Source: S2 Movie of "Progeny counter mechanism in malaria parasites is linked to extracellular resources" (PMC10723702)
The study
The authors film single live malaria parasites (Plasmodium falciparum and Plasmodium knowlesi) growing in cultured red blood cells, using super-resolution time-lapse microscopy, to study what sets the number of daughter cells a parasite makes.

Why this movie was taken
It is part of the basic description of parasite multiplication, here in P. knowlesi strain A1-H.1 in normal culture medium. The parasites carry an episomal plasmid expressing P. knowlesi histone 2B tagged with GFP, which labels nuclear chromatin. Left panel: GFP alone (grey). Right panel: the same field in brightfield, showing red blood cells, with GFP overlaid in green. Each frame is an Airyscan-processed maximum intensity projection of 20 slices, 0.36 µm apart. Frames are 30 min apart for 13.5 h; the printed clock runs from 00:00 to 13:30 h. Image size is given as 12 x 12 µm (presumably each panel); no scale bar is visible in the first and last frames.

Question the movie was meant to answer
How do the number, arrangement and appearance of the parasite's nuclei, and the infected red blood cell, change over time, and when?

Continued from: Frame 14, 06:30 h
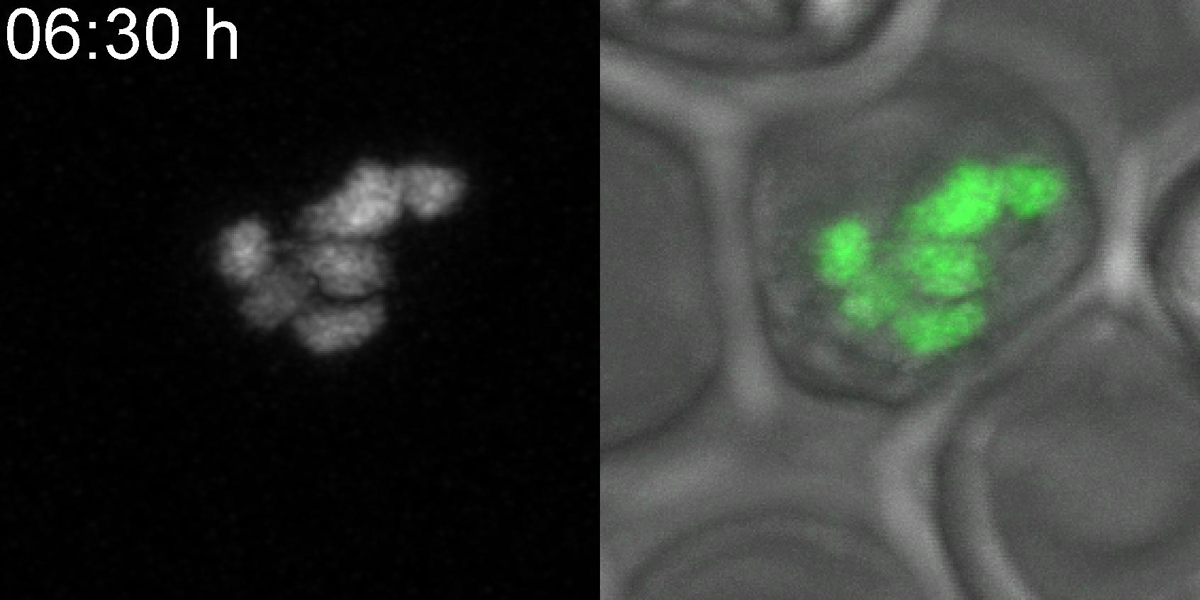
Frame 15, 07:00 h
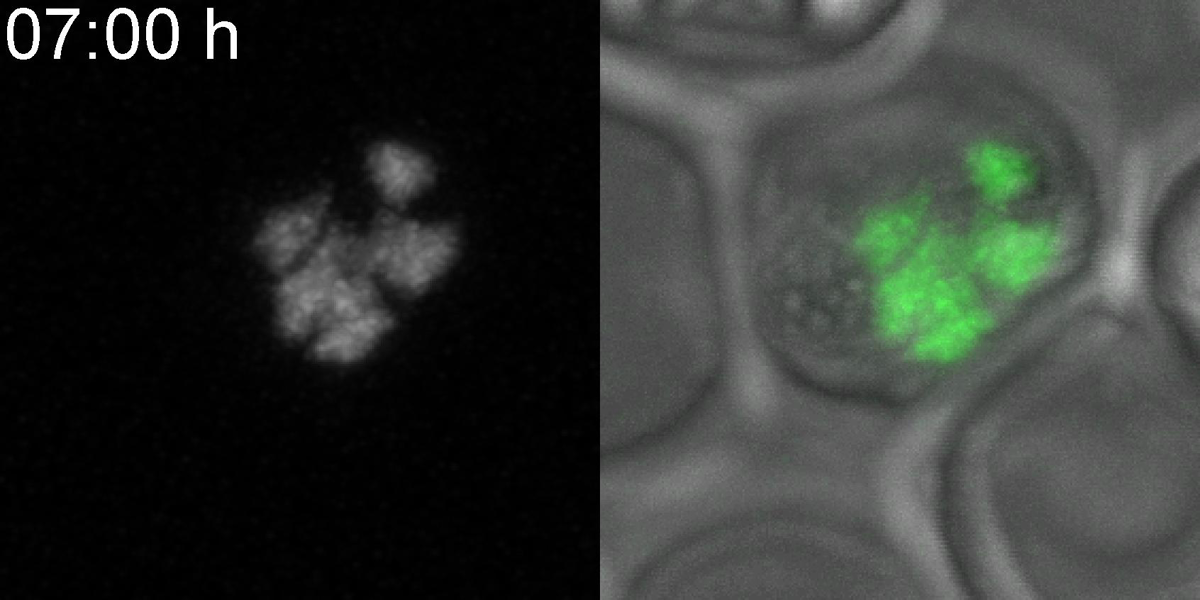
The parasite has reshuffled its nuclei again, with no clear gain in number. The H2B-GFP shows three fairly distinct masses, about 1.3 to 1.8 µm across, beside a crowded cluster roughly 2.6 µm long. Dark clefts divide that cluster into at least two and probably three nuclei, so I count five to six. Any further division could be hidden where nuclei overlap.

The largest, brightest mass from 06:30 h is no longer recognisable, and brightness is more even. It may have split into two nuclei, or two overlapping ones may have moved apart; with this much movement, parentage cannot be traced.

Granular parasite material, probably cytoplasm with vesicles, is now clear on the side the nuclei have left, while the host outline barely changed. The whole parasite is therefore probably still turning or deforming, carrying its nuclei along. Such mobility fits nuclei in a shared cytoplasm, before segmentation; no merozoite outlines are visible.

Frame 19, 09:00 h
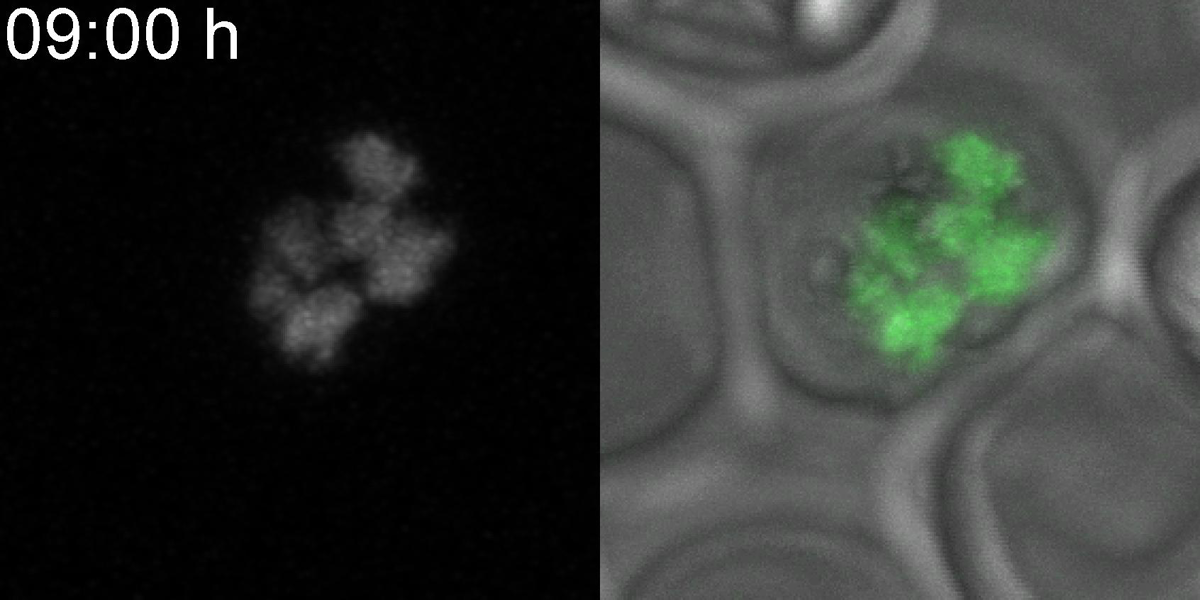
The parasite has kept roughly six nuclei for two hours, apparently pausing between divisions. The clearest view came at 08:00 h, when H2B-GFP showed six fairly round masses, mostly 1.2 to 1.6 µm across, separated by thin dark lines. One was two-lobed, so seven is possible. By 09:00 h about six can again be made out, two of them dim and overlapping, after a crowded stage at 08:30 h that hid the boundaries.

This supports my count at 06:30 h, and a lasting six rather than four or eight strengthens the case for out-of-step division, although stacked nuclei could still be missed. The nuclei may be replicating DNA, which needs no change in number, but this marker does not report synthesis. The lower brightness could reflect bleaching, depth or histone shared among daughters.

The nuclei curved around a dark patch, probably the haemozoin-containing food vacuole, which shifted as they rearranged. The host outline barely changed, and no merozoite outlines appear.

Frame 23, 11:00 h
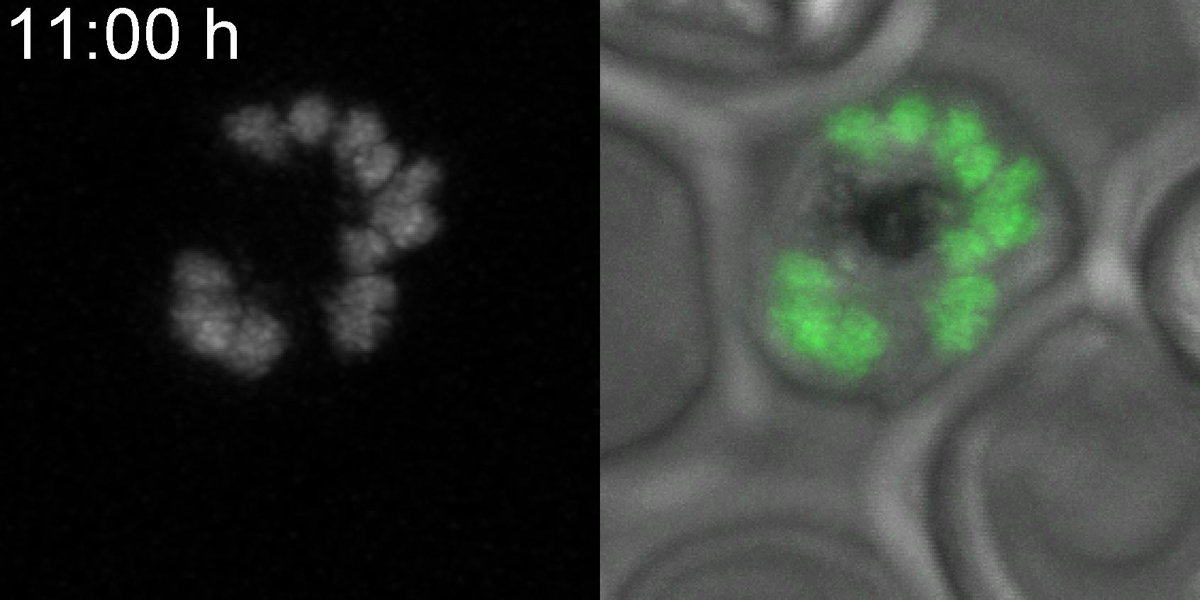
The parasite has resumed nuclear division, going from about six nuclei to roughly ten to thirteen, and has gathered its haemozoin into one body. Most of the visible gain in nuclei came by 10:30 h, when H2B-GFP resolved many small round masses; crowding at 10:00 h makes the exact timing uncertain. Individual nuclei are now often only 0.9 to 1.1 µm across, as expected if replicated chromatin was shared among more daughters. Several touching pairs could be recent sisters or overlapping neighbours, so I cannot tell whether every nucleus divided once.

At 09:30 h the pigment lay in a granular cluster and a separate small dark body on the other side of the nuclei, and at 10:30 h it was still in at least two separated bodies. By 11:00 h there is one much darker body, about 1.6 µm across with a granular fringe, inside an open ring of nuclei. In electron microscopy of *P. knowlesi*, several separate digestive vacuoles fuse into one remnant body late in schizogony (PMC6593759). The same merging probably happens here, although bodies stacked in depth could also look like one.

The ring could be an arrangement preparing for segmentation or a favourable rotation. No merozoite outlines are visible, and the host cell remains intact.

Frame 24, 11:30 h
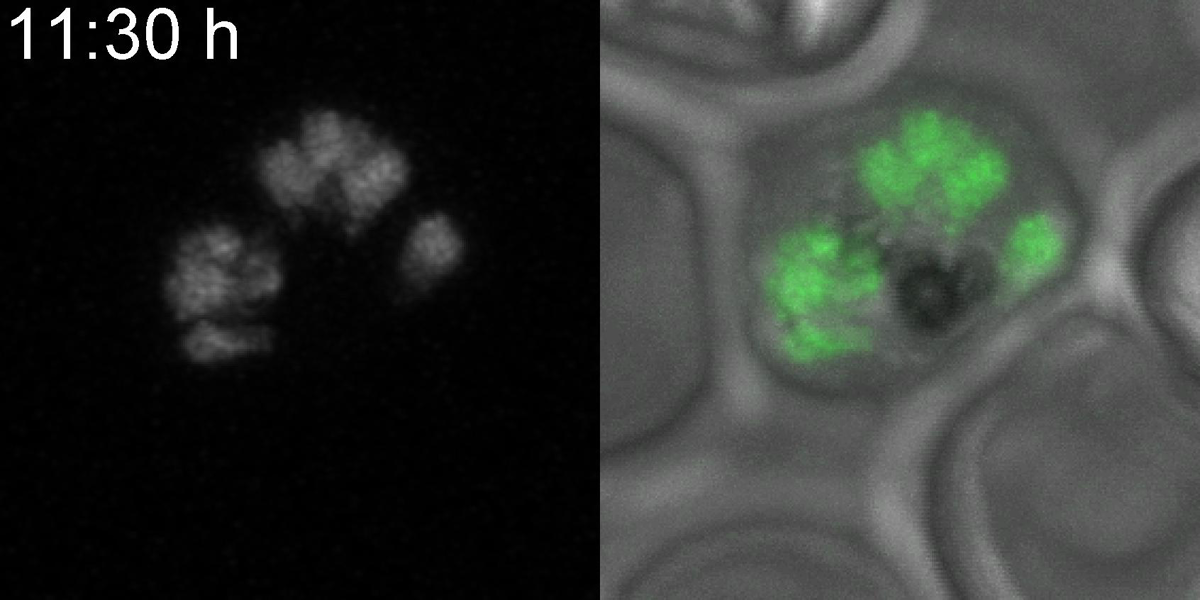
The parasite has regrouped its nuclei rather than divided them further, and its contents are still mobile late in schizogony. The open ring of H2B-GFP masses has broken into a cluster of about three or four nuclei, a lobed group of perhaps three or four, a dim bar and one isolated nucleus. I can separate only about eight to ten, but the ten to thirteen at 11:00 h are probably still there, stacked in depth. The ragged, streaked edges of the lobed group and bar suggest movement during scanning, which makes counting harder.

The main haemozoin body has shifted roughly 1.7 µm towards the host membrane, within an almost unchanged red cell, so the whole parasite has probably rotated or deformed. The ring of nuclei at 11:00 h was therefore at least partly a favourable view. A smaller, paler body lies against the main one and granules trail to the other side, so the pigment is concentrated but not all in one mass. No merozoite outlines are visible.

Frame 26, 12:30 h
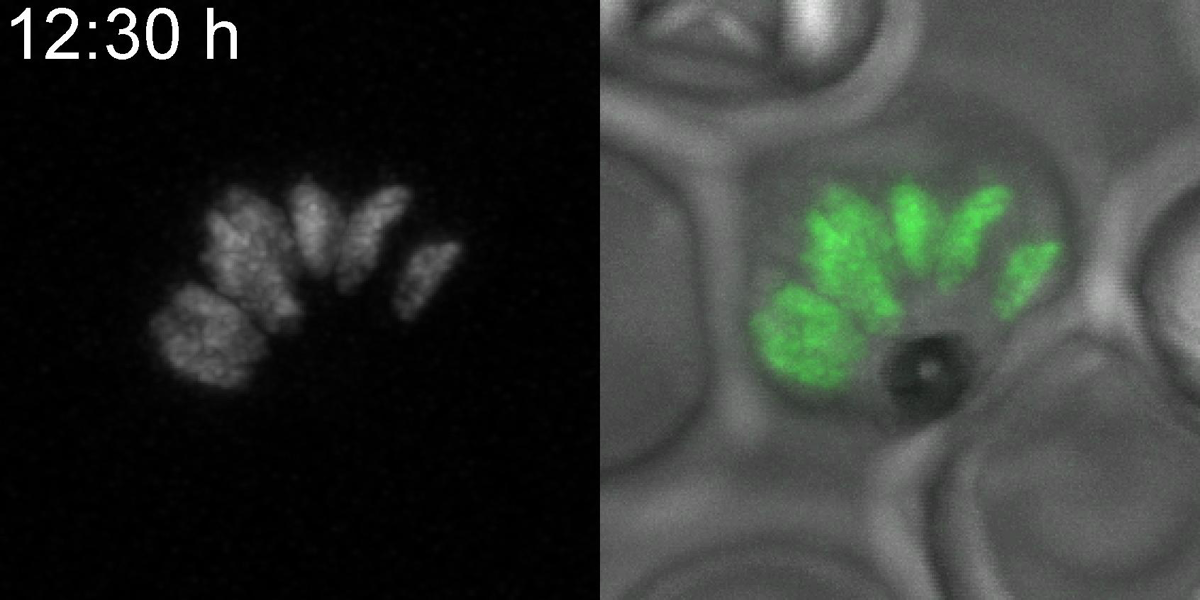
The parasite has drawn its nuclei into a fan around a single haemozoin body, which probably means segmentation is under way, though membranes are unlabelled. At 12:00 h the H2B-GFP formed a crowded band and several separate masses, one tapering inward, and the pigment lay as one dark body with two paler ones in a row beside it. By 12:30 h the paler bodies are no longer visible, merged or hidden, leaving one sharply bounded body about 1.7 µm across near the host membrane. Five chromatin masses surround it: three slender ones, about 1.9 to 2.4 µm long and 0.7 to 1 µm wide, pointing roughly toward the pigment, and two larger ones of about 2 to 3 µm.

In electron microscopy, *P. knowlesi* merozoites still in the schizont are elongated, about 3.6 by 1.2 µm, and stay attached by their basal ends to a pigment-filled remnant body (PMC6593759). Slender nuclei radiating from the haemozoin fit that layout, though flattened nuclei seen edge-on or a late mitosis could look similar.

Nuclei have probably not been lost, because the projected chromatin signal has not fallen; the larger masses likely hold several overlapping nuclei. Five masses still leave the ten to thirteen at 11:00 h uncertain, because lobes could have inflated that count.

The pigment moved more than 1 µm in each half hour, so the parasite's contents remain mobile. The red cell looks intact, and no merozoite outlines are visible.

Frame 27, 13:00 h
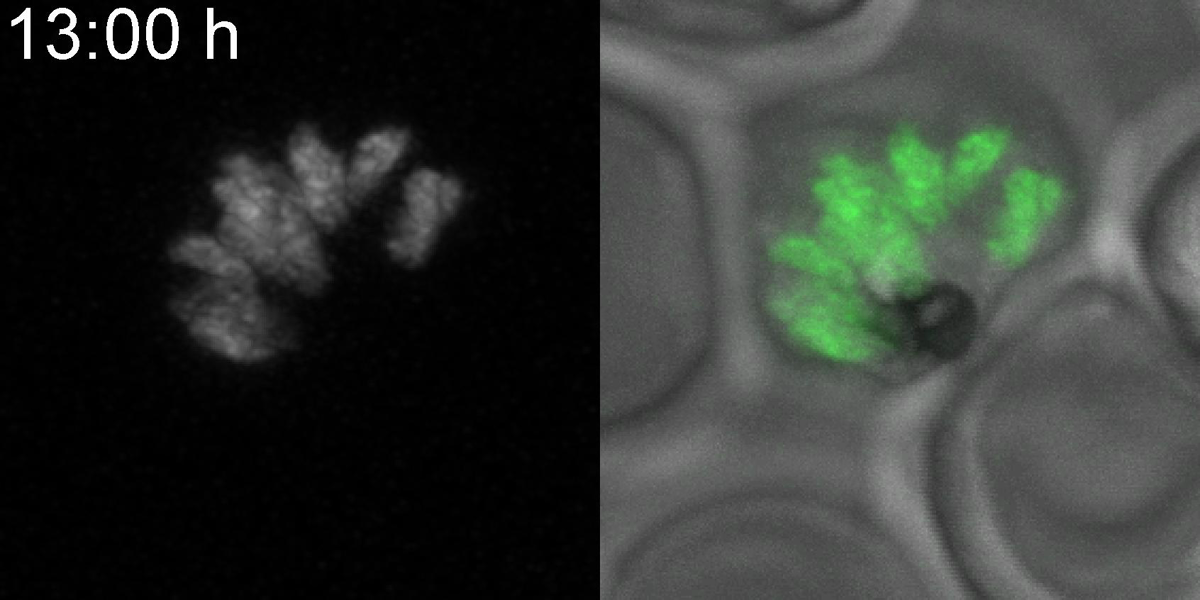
The parasite has kept its nuclei in the same fan around the haemozoin for 30 min, and its contents have nearly stopped moving. Nuclei and pigment appear shifted by about 1 µm, but the neighbouring red cells moved by the same 1.0 µm, so this is drift of the field; relative to the neighbours, the pigment and the slender nuclei moved only about 0.1 to 0.3 µm. In the previous intervals the pigment travelled more than 1 µm each time. A fan locked around the pigment is what forming merozoites anchored to a residual body would show, although one interval is thin evidence.

The mass at one end of the fan now resolves into a slender nucleus, about 1.7 by 0.7 µm, beside a broader, dimmer one, and the nucleus at the other end shows a side lobe. These could be late divisions: in *P. falciparum* the last nuclear divisions are out of step and continue while daughters bud (PMC7302870). Nuclei that were stacked in depth and have tilted apart seem equally likely. I count six masses, and their lobes suggest perhaps eight to ten nuclei, supporting my view that the five masses at 12:30 h hid overlapping nuclei.

The red cell remains intact, and no merozoite outlines are visible.

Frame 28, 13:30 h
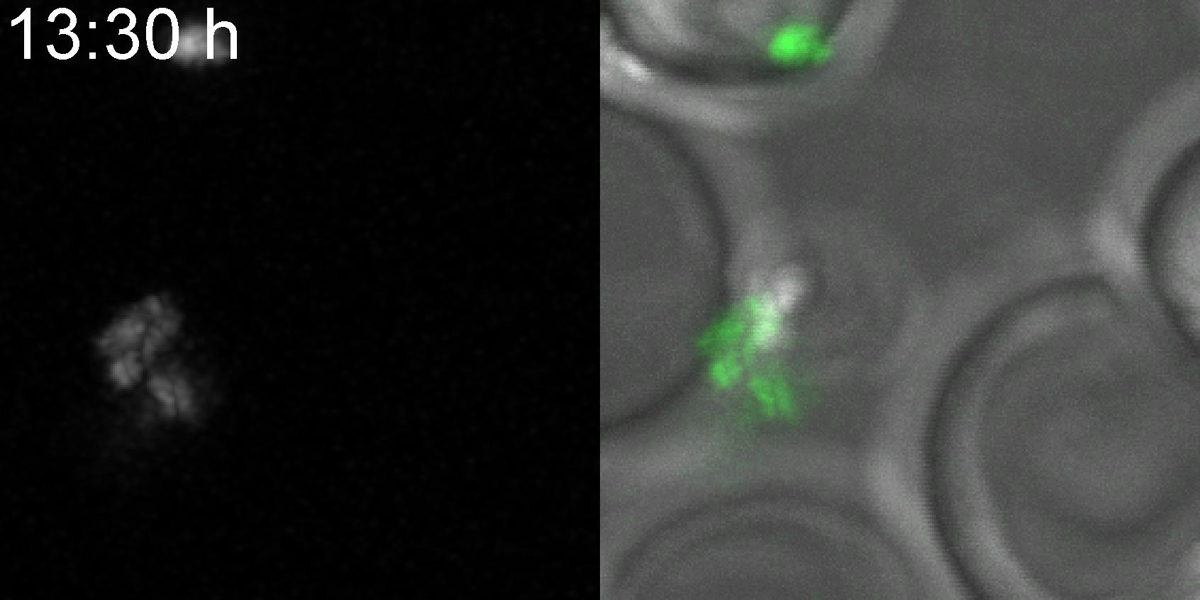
The parasite has most likely finished its cycle and egressed: within 30 min its red cell ruptured and most of the daughter nuclei dispersed. The host outline, the fan and the dark haemozoin body are gone while the neighbouring cells have hardly moved, leaving a faint rounded trace, perhaps membrane remnants. A refractile body beside the remaining chromatin may be displaced haemozoin or unreleased parasite material.

In other work, a kinase and calcium cascade opens the vacuole and then the host membrane, freeing merozoites within minutes (PMC11731718). Here a clump of perhaps four or five H2B-GFP masses, mostly under 1 µm, remains and holds about a fifth of the projected signal present at 13:00 h; it is probably merozoites that failed to disperse or have only begun to. The others probably left the field or the imaged depth. A separate mass about 1.2 µm across overlies the edge of a neighbouring red cell. It could be one or two merozoites attached or invading, but the projection cannot show entry.

If this was normal egress, segmentation was nearly complete at 13:00 h or finished soon after. That does not exclude a few late nuclear divisions, which can overlap with segmentation in *P. falciparum* (PMC7302870). Damage-induced lysis is possible, and the final daughter number remains uncounted.

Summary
*P. knowlesi* multiplies by schizogony: nuclei divide repeatedly in a shared cytoplasm, then segmentation (known from other work; membranes are unlabelled here) packages them into merozoites. H2B-GFP showed one chromatin mass, probably one replicated nucleus, at 00:00 h. It separated into two by 01:30–02:00 h, although a dim bridge at 02:30 h leaves the completion of fission uncertain. The parasite then kept two main nuclei until about 05:00 h, reached three to four by 06:00 h and about six by 06:30 h, and stayed near six until 09:00 h. By 10:30–11:00 h it had roughly ten to thirteen smaller nuclei. Its pigment, still in separate bodies at 09:30–10:30 h, was mostly in one dense body by 11:00 h and appeared as a single body by 12:30 h, matching the fusion of digestive vacuoles into a remnant body described in this species (PMC6593759). Nuclei and pigment kept rearranging inside a nearly unchanged red cell until 12:30 h, when slender nuclei formed a fan around the pigment; the fan then stayed still until 13:00 h. Between 13:00 and 13:30 h the host cell was lost and most of the chromatin dispersed, most likely by egress of merozoites. A small clump stayed behind, and one mass lay over a neighbouring red cell.

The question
The movie answers this partly. It clearly shows one nucleus becoming many smaller ones (00:00, 02:00, 06:00, 11:00 h), and arrangement changing from a single mass to scattered nuclei, a ring and a fan. Chromatin brightness fell by about half by 11:00 h, but its projected area roughly tripled and the summed projected signal did not fall, so spreading of histone among more nuclei explains the dimming better than bleaching. The red cell kept its outline until 13:00 h and was gone at 13:30 h. The first chromatin separation and the host's disappearance are each timed to about 30 min. Later divisions are not: overlap in the projection and 30 min gaps prevent lineage tracing. The final number is unknown, because late nuclei overlapped and daughters left the field. Segmentation itself was never seen; the fan around the pigment is indirect evidence for it.

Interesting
1. Nuclei and haemozoin changed position repeatedly while the host outline held still, then nearly stopped between 12:30 and 13:00 h once field drift is removed. The whole parasite may rotate or deform within its vacuole, or its nuclei may move internally; the late stillness could mark daughters anchored to a residual body. I am confident of the movement but not its cause. Faster three-dimensional imaging with a parasite membrane marker, with and without actin or microtubule inhibitors, would separate these.

2. Numbers near three and six, with a plateau of about two hours at six, suggest out-of-step divisions, perhaps with replication during the pause. In other work on *P. knowlesi*, odd numbers of nuclei are seen (PMC6593759) and gaps between replication rounds lengthen as schizogony proceeds (PMC9255763). I am moderately sure, since stacking could distort the counts. Tracking nuclei in the original image stacks with a spindle marker and a DNA-replication sensor would test it.

3. After rupture, a clump with about a fifth of the projected chromatin signal remained beside a refractile body. It could be merozoites that had not yet separated, or failed to, perhaps through incomplete segmentation or light damage. I have low confidence in any cause. Membrane-labelled parasites at several light doses, filmed every few seconds around egress, would show whether clumping is normal. They would also show whether the mass on the neighbouring cell is attached or invading.

